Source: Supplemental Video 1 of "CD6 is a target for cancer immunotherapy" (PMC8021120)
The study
CD6 is a lymphocyte surface protein with two known ligands, CD318 and CD166, found on many cancer cells. The authors co-culture human cancer lines with human blood mononuclear cells (PBMCs) or purified lymphocytes and test how an anti-CD6 antibody, UMCD6, affects cancer cell killing.

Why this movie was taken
It compares antibody treatments in an IncuCyte live-imaging assay. MDA-MB-231 triple-negative breast cancer cells carry nuclear mKate2 (red; red nuclei are counted as surviving tumor cells). A caspase-3/7 reagent turns dying cells green. PBMCs are unlabeled. Five panels, left to right: PBMCs pre-incubated 1 h with nivolumab or pembrolizumab (both anti-PD-1), UMCD6, or anti-vWF (control antibody), then caspase reagent only (tumor cells, no PBMCs or antibody). PBMCs are added at about 8 h. Below, graphs plot green (left) and red (right, log2 axis) counts per image against scan number, one scan per hour, n=12. Each panel has a scale bar and clock, values not legible here.

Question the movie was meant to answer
How do tumor cell number and caspase signal change over time under each treatment, and do the treatments differ?

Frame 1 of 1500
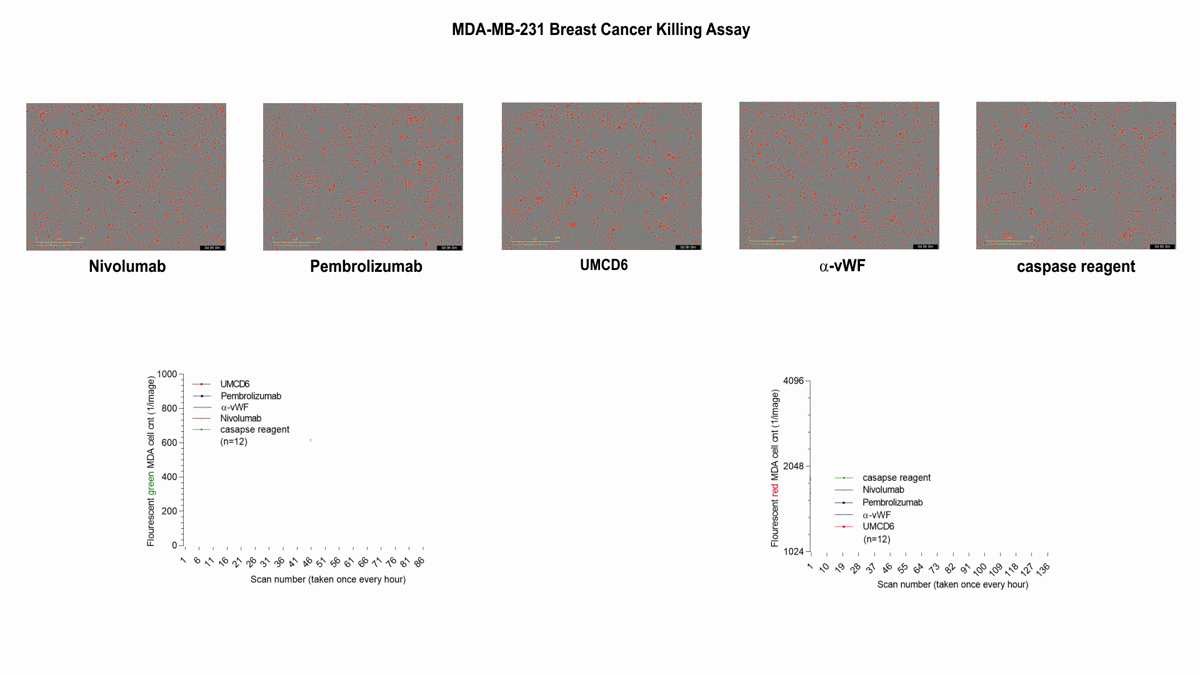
MDA-MB-231 breast cancer cells are growing here alone, before any immune attack, each marked by nuclear mKate2 so that surviving tumor cells can be counted. PBMCs, due at about 8 h, will bring T cells and NK cells. In other work, such lymphocytes kill by forming a synapse and delivering perforin and granzymes, or by engaging death receptors. Both routes can activate caspase-3/7, which the reagent reports, before the nucleus breaks down and its mKate2 is lost.

Tumor cells can restrain this attack. MDA-MB-231 is known to express PD-L1, which inhibits lymphocytes through PD-1, the receptor blocked by nivolumab and pembrolizumab. CD318 and CD166 on cancer cells can engage lymphocyte CD6, and the experiment asks whether UMCD6 releases a comparable or stronger brake. Anti-vWF controls for adding an antibody, and the reagent-only wells show unopposed tumor growth.

At 0 h on the clock, mKate2-positive nuclei are scattered through all five fields at broadly similar density, somewhat sparser in the reagent-only field, and open substrate leaves room to proliferate. No caspase signal is evident at this resolution, so there is little apoptosis at baseline. The graphs are still empty, so one field per treatment cannot show whether the wells began with equal numbers of tumor cells.

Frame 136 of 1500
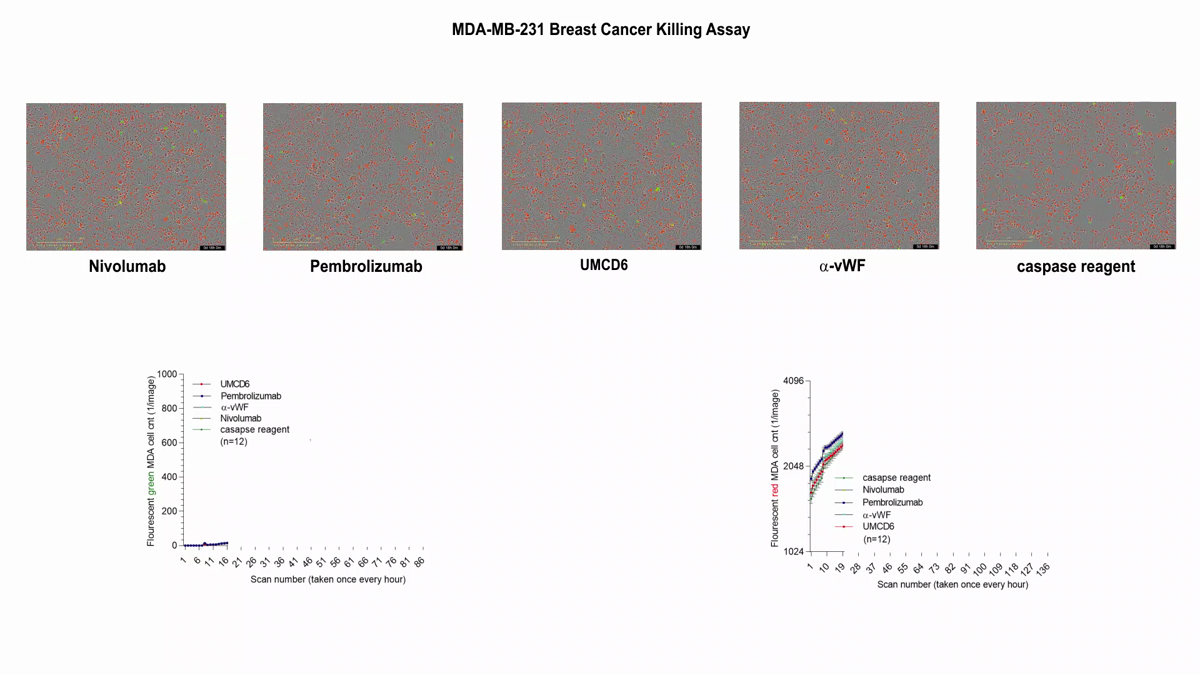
The tumor cells are still multiplying faster than they die in every condition, even though PBMCs were due about 10 h ago. By 18 h, mKate2 counts have risen from roughly 1,570-1,850 to 2,350-2,650 per image, a rate plausible for ordinary MDA-MB-231 division. The wells did not begin equal: pembrolizumab wells started highest and reagent-only wells lowest, so the pembrolizumab lead does not show weaker killing. All the curves step up at scans 8-9, too abruptly and too uniformly for a burst of mitosis. The transmitted-light image changes at the same moment in all five fields, including the one without PBMCs, and the caspase count blips for a single scan, so handling or refocusing when PBMCs were added is the likelier cause. Growth is somewhat slower afterward, but across conditions, so this is not evidence of killing.

Scattered caspase-3/7-positive cells now appear, including in wells without PBMCs, so some are dying spontaneously. Their plotted count remains around 1% of tumor cells or less, with no clear treatment effect. Lymphocytes are probably still settling, finding targets and activating.

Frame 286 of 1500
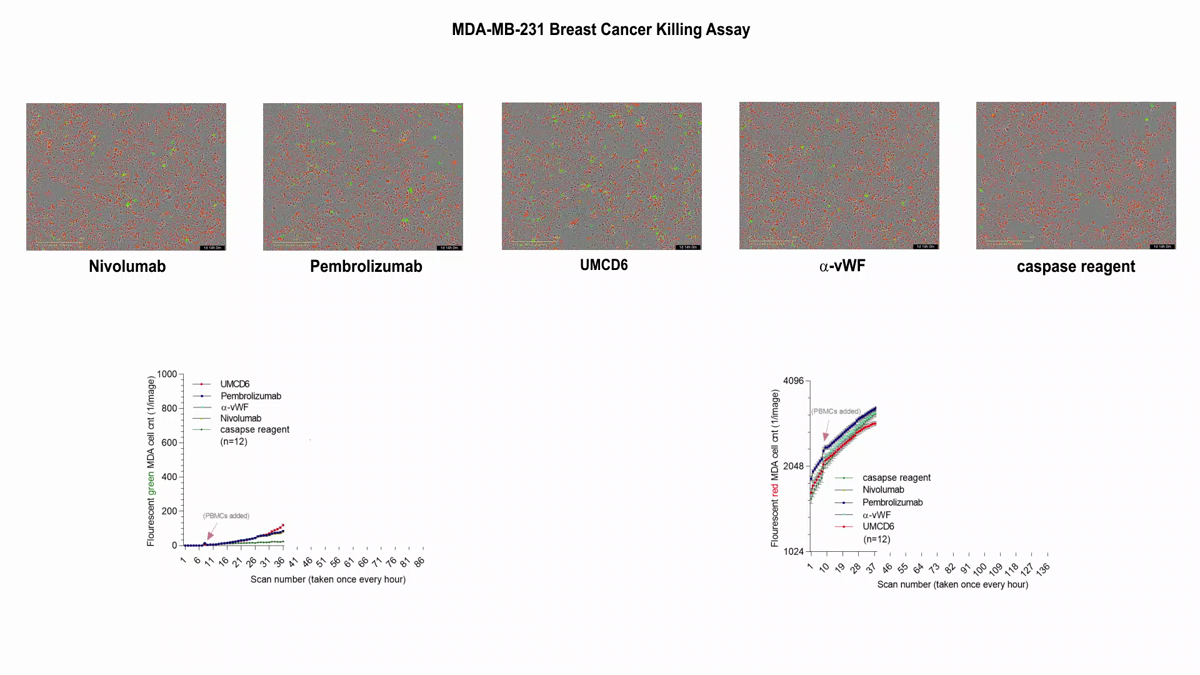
The immune attack is becoming measurable, with UMCD6 wells beginning to break away. By 38 h their mKate2 curve is bending over near 2,900 nuclei per image, while the other populations continue toward 3,100-3,300. Tumor growth there is slowing, but losses do not yet outpace division.

Caspase-3/7 activation first rises above the reagent-only baseline in PBMC wells generally, then UMCD6 pulls ahead over the last several scans, to about 120 per image versus 80-90 with pembrolizumab and roughly 25 without PBMCs. Dying PBMCs could contribute to that signal, but the accompanying mKate2 slowdown favors tumor killing.

This divergence comes some 20 h or more after PBMC addition, despite antibody pre-incubation, so the delay probably reflects target finding, lymphocyte activation and accumulating hits. UMCD6 is known to make lymphocytes internalize CD6, which may ease restraint on killing. Anti-PD-1 shows no clear advantage over anti-vWF, perhaps because PD-1 is not the main brake this early.

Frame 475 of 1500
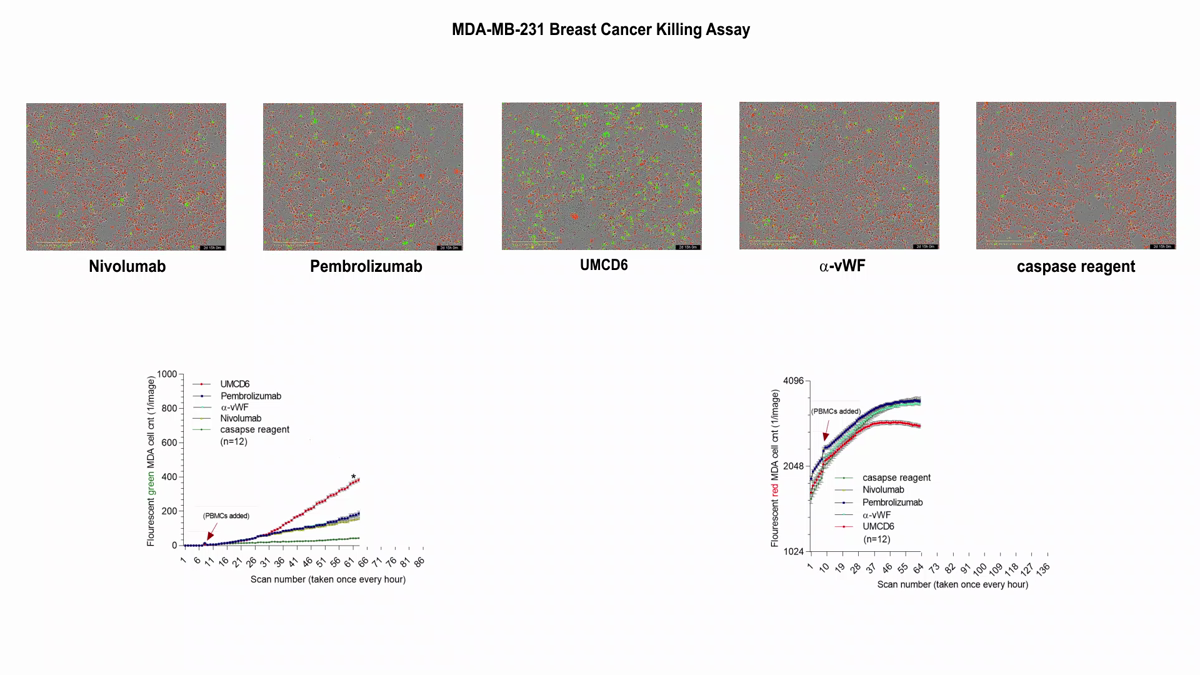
The balance in the UMCD6 wells has tipped from growth to net loss: tumor cells now die or lose mKate2 faster than they divide. Their count levels off near 2,920 per image, then slips to about 2,840 by 63 h, while the other populations reach 3,400-3,550 and plateau. That plateau also occurs without PBMCs, so crowding or nutrient depletion probably explains it better than immune killing.

Caspase-3/7-positive cells in UMCD6 wells climb almost steadily, about 10 per hour, from roughly 120 to 385, against about 155-190 in the other PBMC wells and 45 with reagent alone. They are spread across the field, suggesting many separate attacks. The near-linear rise fits sustained lymphocyte killing, with remnants accumulating, more than one synchronized burst. CD6 loss may be keeping lymphocytes more cytotoxic, but no UMCD6-only wells are shown to exclude direct antibody toxicity. Anti-PD-1 still gives no clear gain over anti-vWF.

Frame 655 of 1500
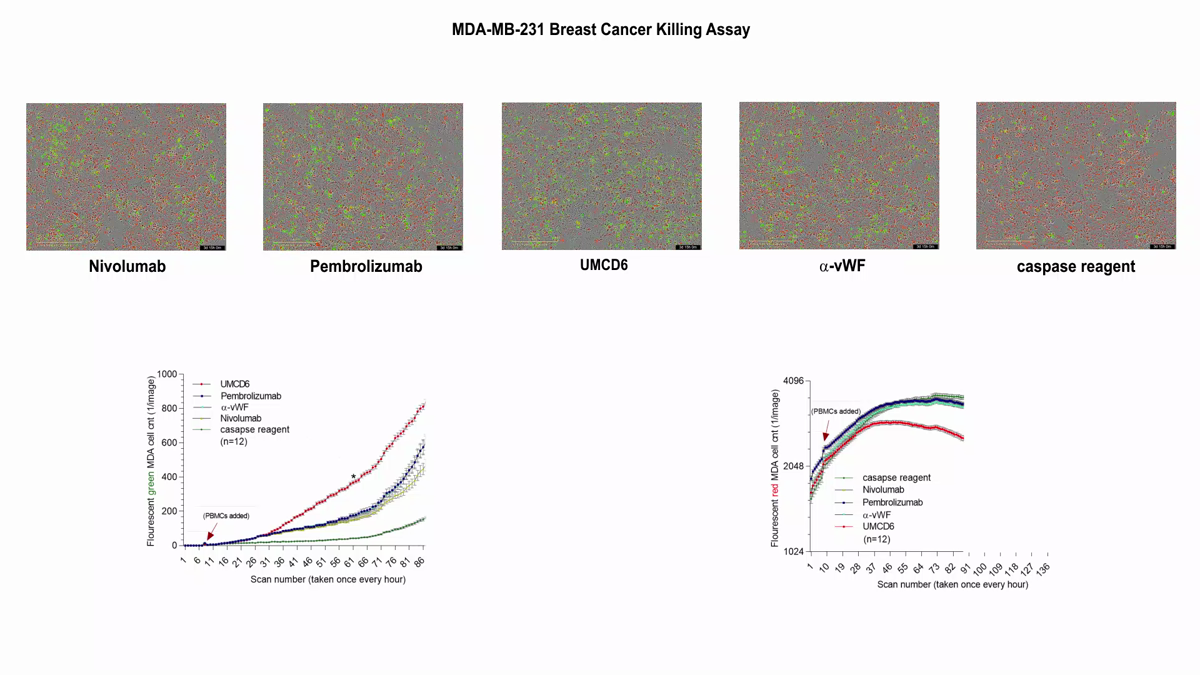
Apoptosis is now accelerating in every population, while UMCD6 wells keep losing tumor cells fastest. From 63 to about 87 h, their caspase-3/7 count climbs from roughly 385 to 820 per image, nearly double its earlier hourly rate, and mKate2 counts fall from about 2,840 to 2,570. Fewer mKate2-positive nuclei remain between the dying cells.

The upturn begins near scan 68 and also occurs without PBMCs (about 45 to 155), so crowding, nutrient depletion or a shared disturbance probably contributes. Over scans 69-72 the image changes appearance in all five fields and mKate2 counts step up together, which points to handling or refocusing, yet apoptosis keeps climbing afterward. The larger rise in the other PBMC wells, to roughly 440-600, suggests late lymphocyte activation too, perhaps against foreign donor antigens, although dying PBMCs may add signal. Their tumor cells also tip into net loss: mKate2 counts slip about 4% from the scan-72 peak to 3,300-3,400, against 1-2% without PBMCs.

UMCD6's absolute caspase lead persists, but its relative lead shrinks, fitting earlier onset of killing. Where the anti-vWF caspase curve can be seen, it runs close to pembrolizumab, and nivolumab runs below both, so neither anti-PD-1 antibody shows more killing than the control.

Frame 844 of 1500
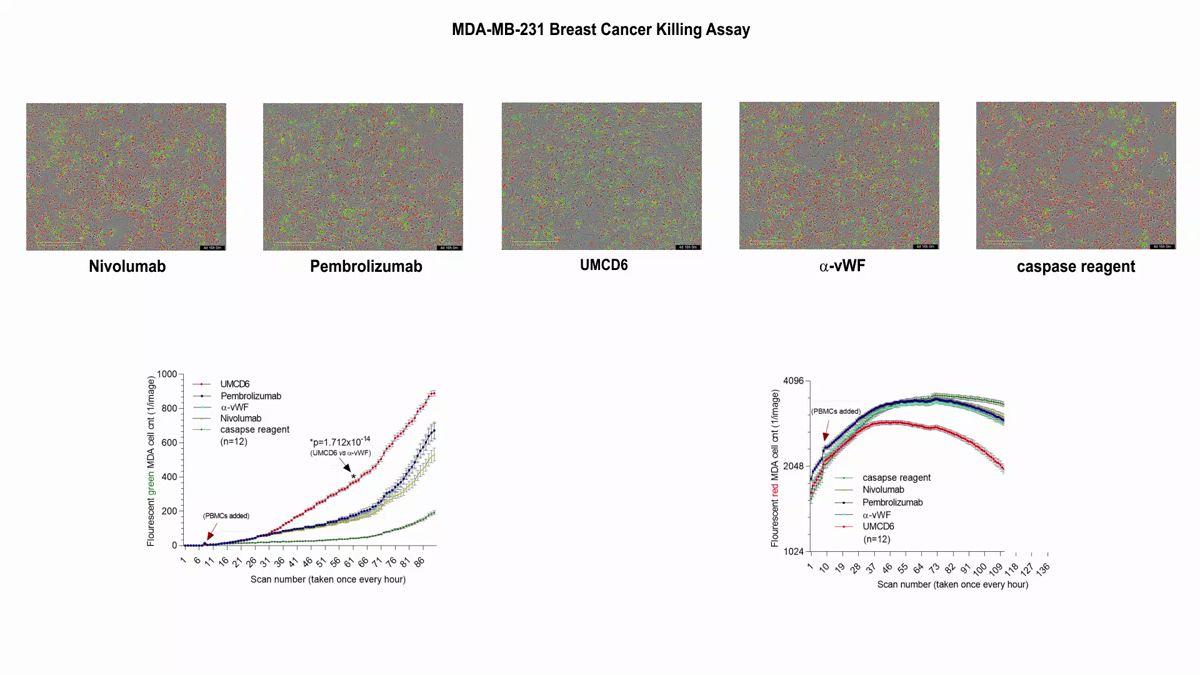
The UMCD6-treated co-cultures are collapsing faster: mKate2 counts fall from roughly 2,570 to 2,000 per image between about 87 and 110 h, about twice the previous hourly loss. Net loss in the other PBMC wells also steepens, from about 3,300-3,400 to 2,900-3,080, while tumor cells without PBMCs lose only some 5-6%. That gap suggests late immune killing beyond culture aging, with cumulative hits or continued lymphocyte activation likely driving it. Anti-PD-1 still shows no clear advantage over anti-vWF.

The caspase graph stops near scan 90, with UMCD6 around 890, so the later losses have no matching apoptosis count. In the fields themselves, caspase-positive area peaks at about 88-95 h with PBMCs and then drops, by roughly half in the UMCD6 field, although tumor cells are disappearing faster than before. Targets there are fewer, and dead cells plausibly lose signal or detach faster than new ones light up. Tumor cells without PBMCs instead keep gaining caspase signal, in local clusters, consistent with crowding or depletion stress. The displayed p-value (1.7×10⁻¹⁴, UMCD6 versus anti-vWF near scan 61) supports the earlier caspase difference, but not its mechanism.

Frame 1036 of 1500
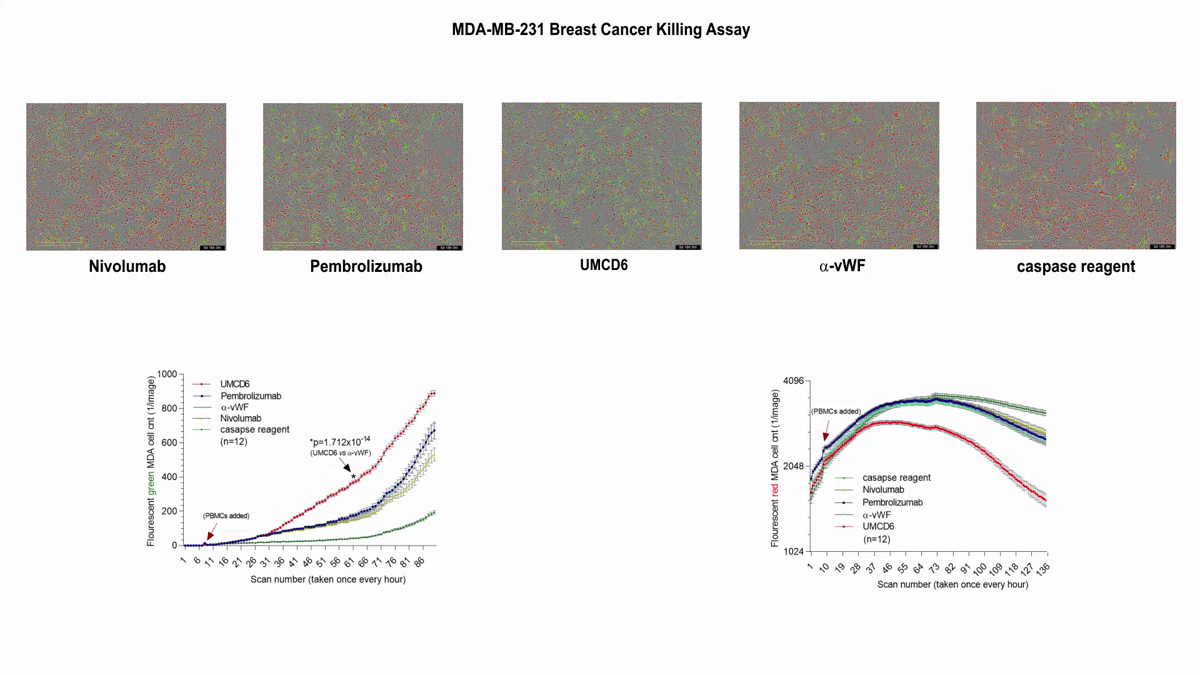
The UMCD6 co-cultures keep shrinking, but their proportional loss is now easing, from about 1.2-1.3% per hour around 100-118 h to under 0.9% by about 135 h. Their mKate2 count falls from roughly 2,000 to 1,560 per image between 110 and 134 h, slightly below the starting density and nearly half the peak. Killing therefore persists but takes a smaller share of the remaining cells each hour, which could mean lymphocyte exhaustion or death, or survivors that are harder to find or kill.

Tumor cells in the other PBMC wells drop about 13-15%, to 2,500-2,700, versus some 7% without PBMCs, so late loss continues there on top of culture decline. Nivolumab wells retain slightly more cells and pembrolizumab tracks anti-vWF, so PD-1 blockade still adds no visible killing.

Caspase-3/7 signal thins in all five fields despite these losses, including the UMCD6 field and, now, the field without PBMCs. Old apoptotic cells probably disintegrate, detach or fade faster than new ones appear, making late caspase brightness a poor measure of cumulative death.

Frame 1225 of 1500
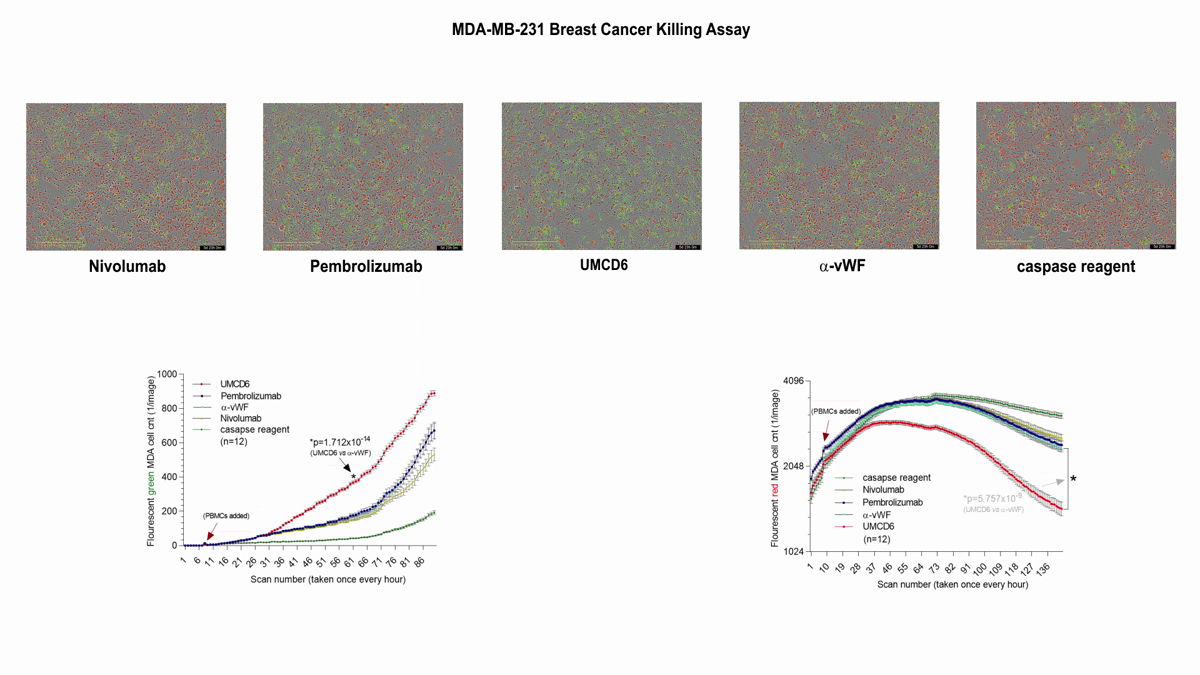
The UMCD6 co-cultures finish with far fewer tumor cells, but the tumor has not been cleared. Over the last hours of recording, to about 143 h, their mKate2 count slips from roughly 1,560 to 1,450 per image, about half its peak. The loss has eased to about 0.8% per hour, not far above the 0.6-0.7% in anti-vWF wells, so tumor cells were still being lost but the extra effect of UMCD6 was fading. The UMCD6 field nevertheless still carries the most caspase signal. The cells and curves then stay fixed while statistics are added, so that stasis is not biological.

Anti-vWF wells end near 2,370, pembrolizumab slightly higher, nivolumab about 2,580 and cells without PBMCs about 3,100. The gap between anti-vWF and reagent alone probably reflects background lymphocyte killing, perhaps against foreign donor antigens, but reagent-only wells lack both PBMCs and antibody, and competition for nutrients could contribute. UMCD6 wells retain roughly 40% fewer tumor cells than anti-vWF wells (p = 5.8×10⁻⁹).

This fits UMCD6 making lymphocytes more cytotoxic through CD6, although receptor loss and effector identity are not shown. Survivors may reflect too few or exhausted effectors, or resistant cells. Anti-PD-1 never outperformed the control here.

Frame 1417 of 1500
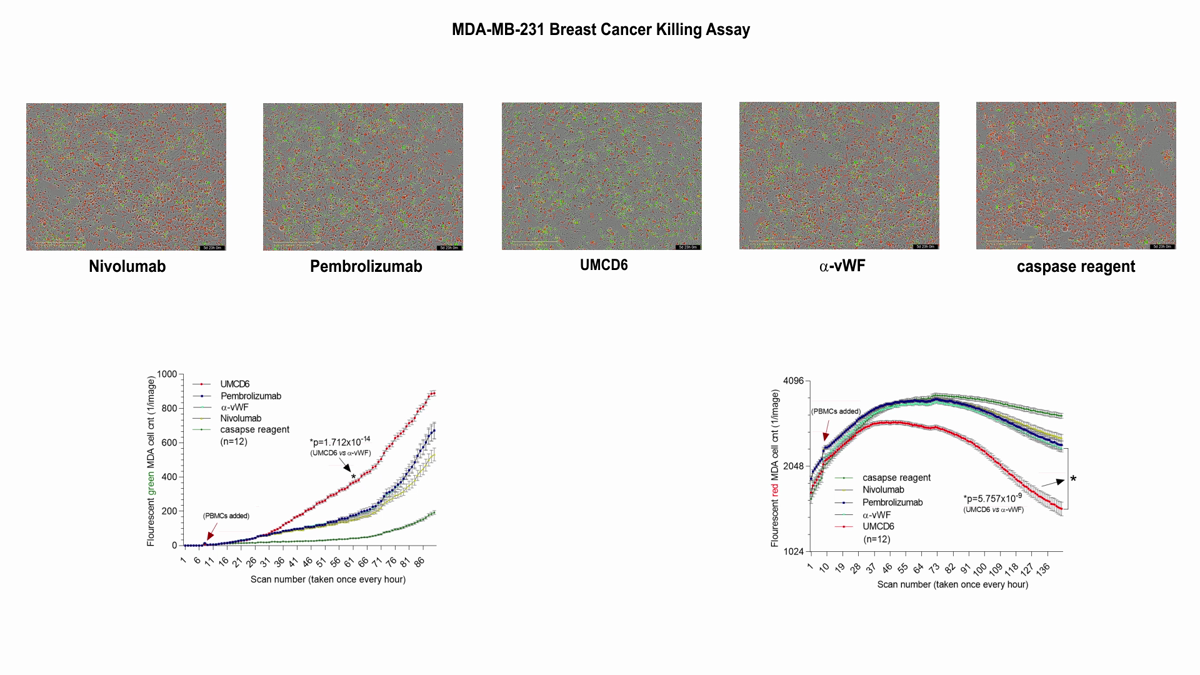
The tumor cells and lymphocytes show no further response here: recording has ended at about 143 h, and the same final scan is held while the statistical label finishes appearing. The unchanged cells therefore do not show that killing stopped. The UMCD6 mKate2 curve was still falling at its last point, so its eventual floor, or any regrowth by survivors, remains unknown.

The order of events is the strongest biological evidence. In UMCD6 wells, caspase-3/7 activation pulled ahead at about 30-38 h, as tumor growth began to slow and before net loss, which fits tumor cells being killed more than simply failing to divide. Losing a CD6-linked restraint on lymphocytes is one explanation. In other work UMCD6 also raises the activating NKG2D-DAP10 receptor in an NK cell line (PMC10821976), so active stimulation through CD6 is another, and the movie cannot separate them. Testing this would require UMCD6 without PBMCs, purified effector cells and a measure of surface CD6. The lack of benefit from anti-PD-1 applies to this co-culture, where PD-1 may not be the limiting brake, and does not predict patient responses.

